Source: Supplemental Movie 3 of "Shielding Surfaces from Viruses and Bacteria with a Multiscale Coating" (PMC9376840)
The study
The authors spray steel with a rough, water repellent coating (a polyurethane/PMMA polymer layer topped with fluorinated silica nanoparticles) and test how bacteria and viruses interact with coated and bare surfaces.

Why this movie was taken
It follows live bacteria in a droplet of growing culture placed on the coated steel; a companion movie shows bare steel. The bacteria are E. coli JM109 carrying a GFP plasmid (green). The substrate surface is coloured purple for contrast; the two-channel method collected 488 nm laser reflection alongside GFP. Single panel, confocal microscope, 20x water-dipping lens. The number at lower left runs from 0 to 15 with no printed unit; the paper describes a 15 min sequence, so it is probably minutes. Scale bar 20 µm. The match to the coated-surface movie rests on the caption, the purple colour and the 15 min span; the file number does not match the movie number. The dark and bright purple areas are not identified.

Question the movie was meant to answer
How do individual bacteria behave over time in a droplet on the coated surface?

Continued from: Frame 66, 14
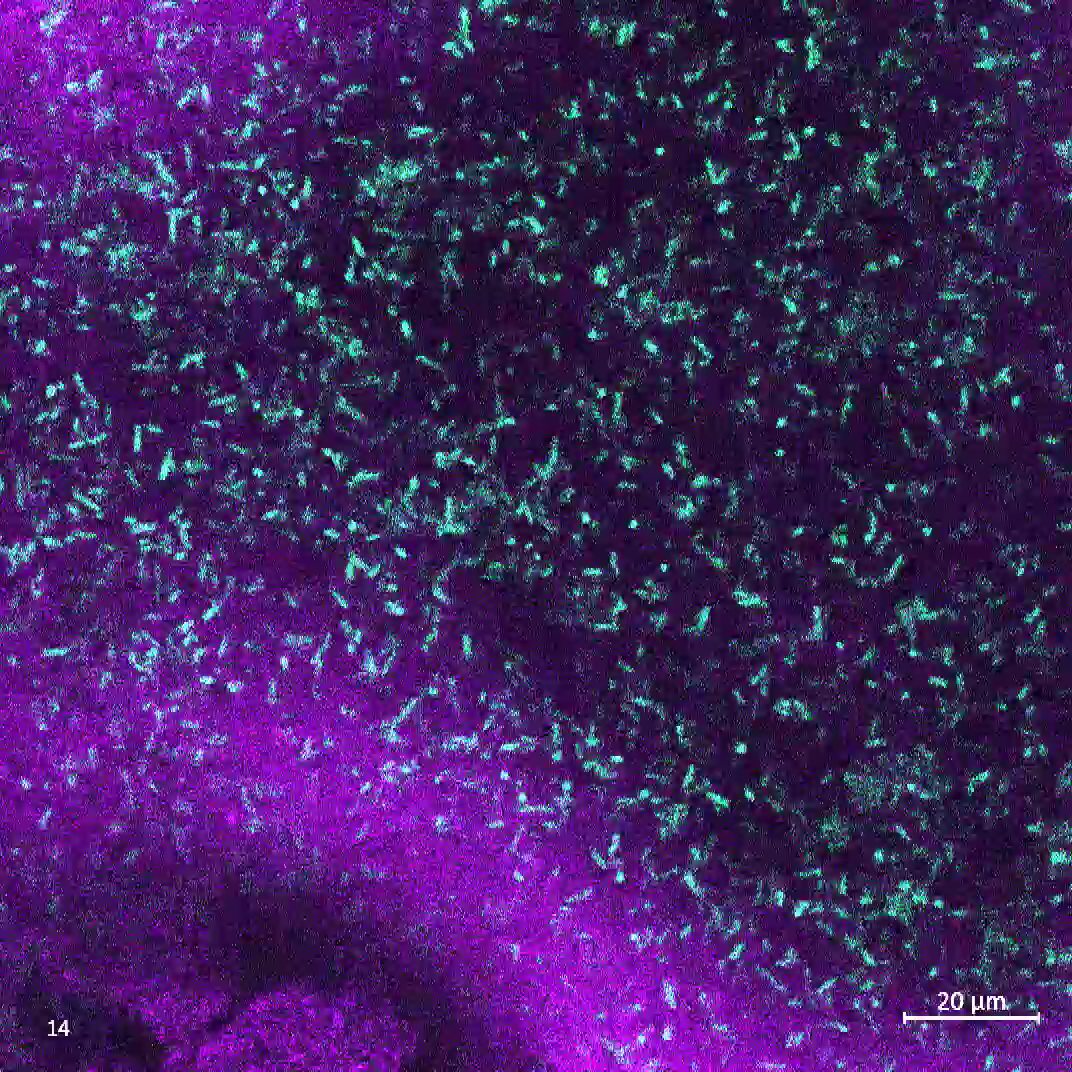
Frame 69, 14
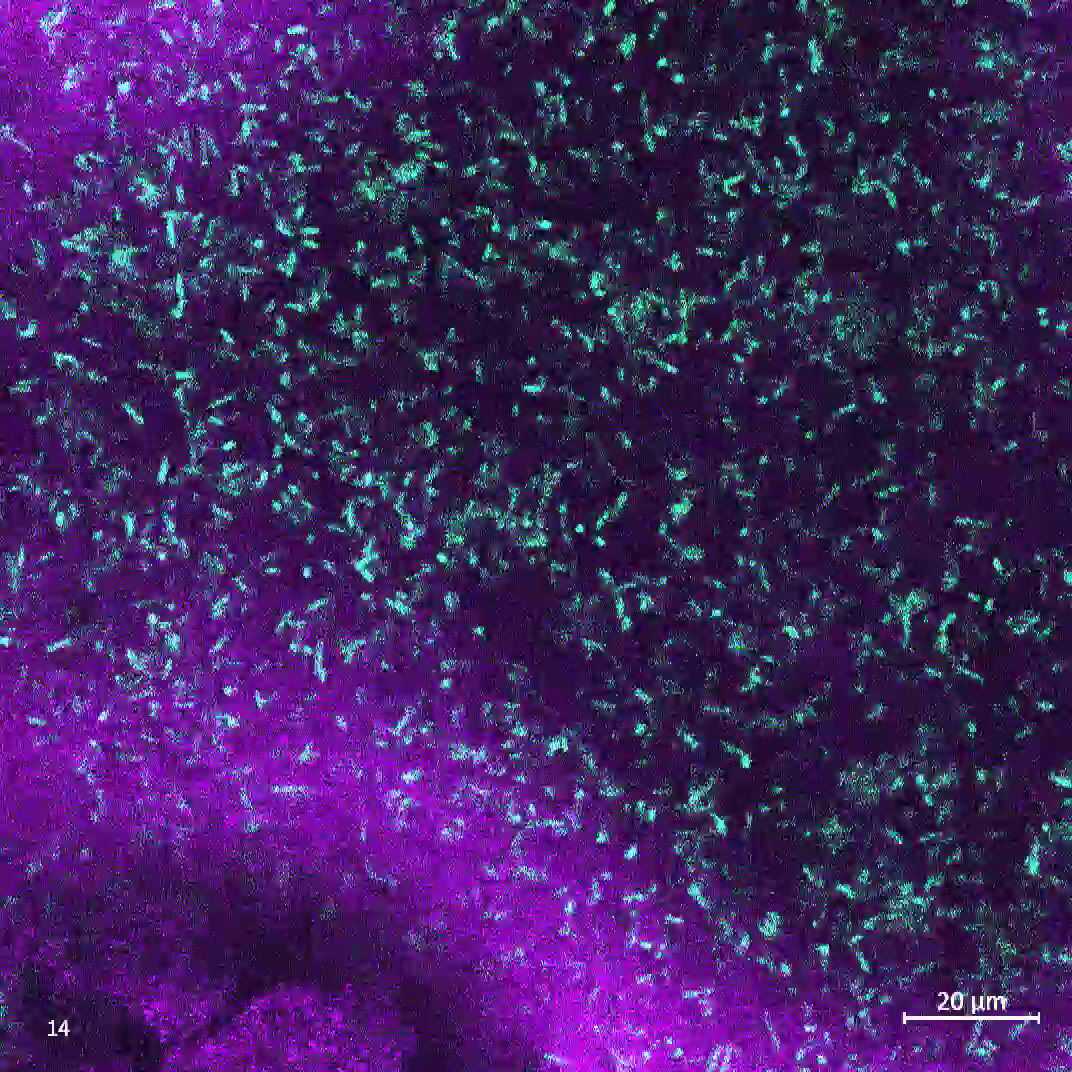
Most suspended bacteria are still exchanging through this plane, but a few rods may now be pausing at the denser edge of the population. One upright rod there keeps its position within about 1 µm and much the same tilt, and a nearly horizontal rod nearer the reflecting band does likewise. A free rod would normally reorient within seconds, so brief contact with the coating or a neighbouring clump is plausible, though in a crowd this dense replacement by similar cells would match a few rods by chance. The long-held rod on the band beside the textured corner is firmer evidence: it is again within a micrometre of its place. In the far bright corner about one object in six keeps its site, two to three times what chance would give.

Around them, most rods are unmatched, and the curved and crossed shapes have dissolved, as chance alignments would. The loose central cluster stays within about 3 µm while its cells rearrange, and the larger clumps shift only 1-2 µm, so flow near them remains weak. No colony is evident, and the textured corner stays nearly cell-free.

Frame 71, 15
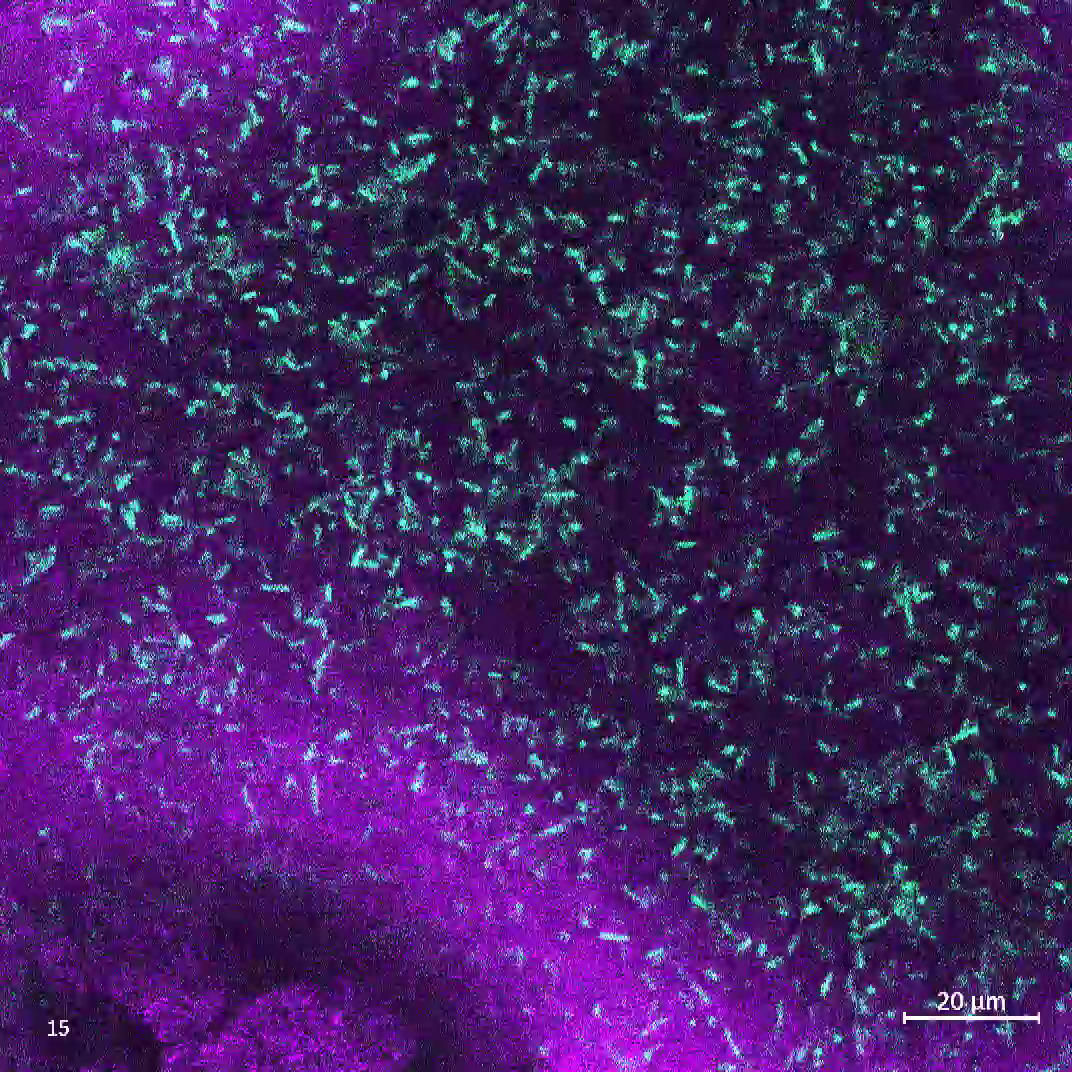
The bacterial population reaches the end of the recording still mostly mobile, with a minority held and no colony. Sharp rods in the central population again match little more often than chance would give. Near the edge away from the reflecting band, one of two upright rods that lay in line stays within about 1 µm, tilting slightly, while its neighbour is gone. This fits a loose hold that lets one cell pivot, though a similar cell could have replaced it. The rod on the band beside the textured corner is still in place with nearly its earlier tilt, so contact can last for many clock units.

The clumps shift only about 1-2 µm, so diffusion or swimming remains likelier than flow for the exchange. The central cluster stays put as its cells rearrange. GFP now covers about twice the area it did at clock 0, although isolated cells are no brighter, so there are more cells in the plane. E. coli needs about 20 min to double even at its fastest, so settling, inflow or evaporation probably adds to any growth. Weak contact, perhaps limited by trapped air or low adhesion, would explain why most cells stay free, but this movie alone can't credit the coating without the bare-steel comparison.

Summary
E. coli JM109 sit in growing culture over a rough, water-repellent coating, where diffusion, possibly swimming, and liquid movement bring cells to the imaged plane and away again. In the central population, sharp GFP-marked rods changed place between images about half a clock unit apart, matching at or little above chance. Until about clock 6, clumps drifted up to 20 µm in two units. Drift nearly stopped by clocks 8-9, then partly reversed at about 5-6 µm per unit near the band, while rods kept exchanging throughout.

A minority stayed. In the far bright corner some cells held their sites from clock 0. A rod on the band beside the textured corner settled by about clock 6-8 and then stayed within about 1 µm to clock 15. An arched object on the band was not held: it drifted about 19 µm from clock 10 to 13, with the suspension around it. Chains dissolved quickly and no colony formed.

The plane filled steadily: GFP-covered area doubled and resolved spots rose by about 40%, though isolated cells were no brighter. That is fast for growth alone, so settling, inflow or evaporation probably contributed.

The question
Individual bacteria mostly stay mobile: they pass through the plane, meet neighbours and leave, while a small minority remains near one site for many clock units. Clocks 0, 8, 11, 13 and 15 show this turnover and the rise in number; 8 to 15 show the held rod.

The companion movie on flat, grained metal, evidently bare steel, differs sharply. There about half of the GFP-marked objects keep their place from one image to the next, and their number rises more than threefold in 15 units. Here about 15-20% do so in the far bright corner and about 4-7% elsewhere, where chance gives 3-5%.

The movie still answers only partly. The steel view lies on the surface, whereas many cells here may lie in liquid above the coating, where mobility says little about adhesion. Gaps between images prevent tracking most cells, so swimming and diffusion can't be separated. Held rods could be adhered or trapped.

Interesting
1. *Retention at particular sites.* Held cells concentrate in a strongly reflecting corner and beside the textured margin, perhaps where relief or coating defects offer grip. On another superhydrophobic film of silica and fluorinated chains, an adhesin-expressing E. coli attached more than on the plain film and preferred crevices [PMC10058955]. Persistence here is convincing; cause is uncertain. Fast z-stacks, surface mapping, gentle rinsing and adhesin mutants could test it.

2. *Long-lived speckled clumps.* One patch beside the band stays within about 5 µm of its site from clock 0 to 15, while others drift, stall and turn back. They could be cell aggregates or debris carrying cells, some resting on the coating. I am confident they persist, but not what they are. Membrane, matrix and viability stains, with tracer beads to measure flow, would help.

3. *A nearly cell-free textured corner.* The scarcity is clear throughout, even as the rest fills. Trapped air could exclude cells, but the plane may simply cut through a raised part of the coating there. A dye in the medium, z-stacks and wetting the coating with a low-surface-tension liquid could distinguish these.

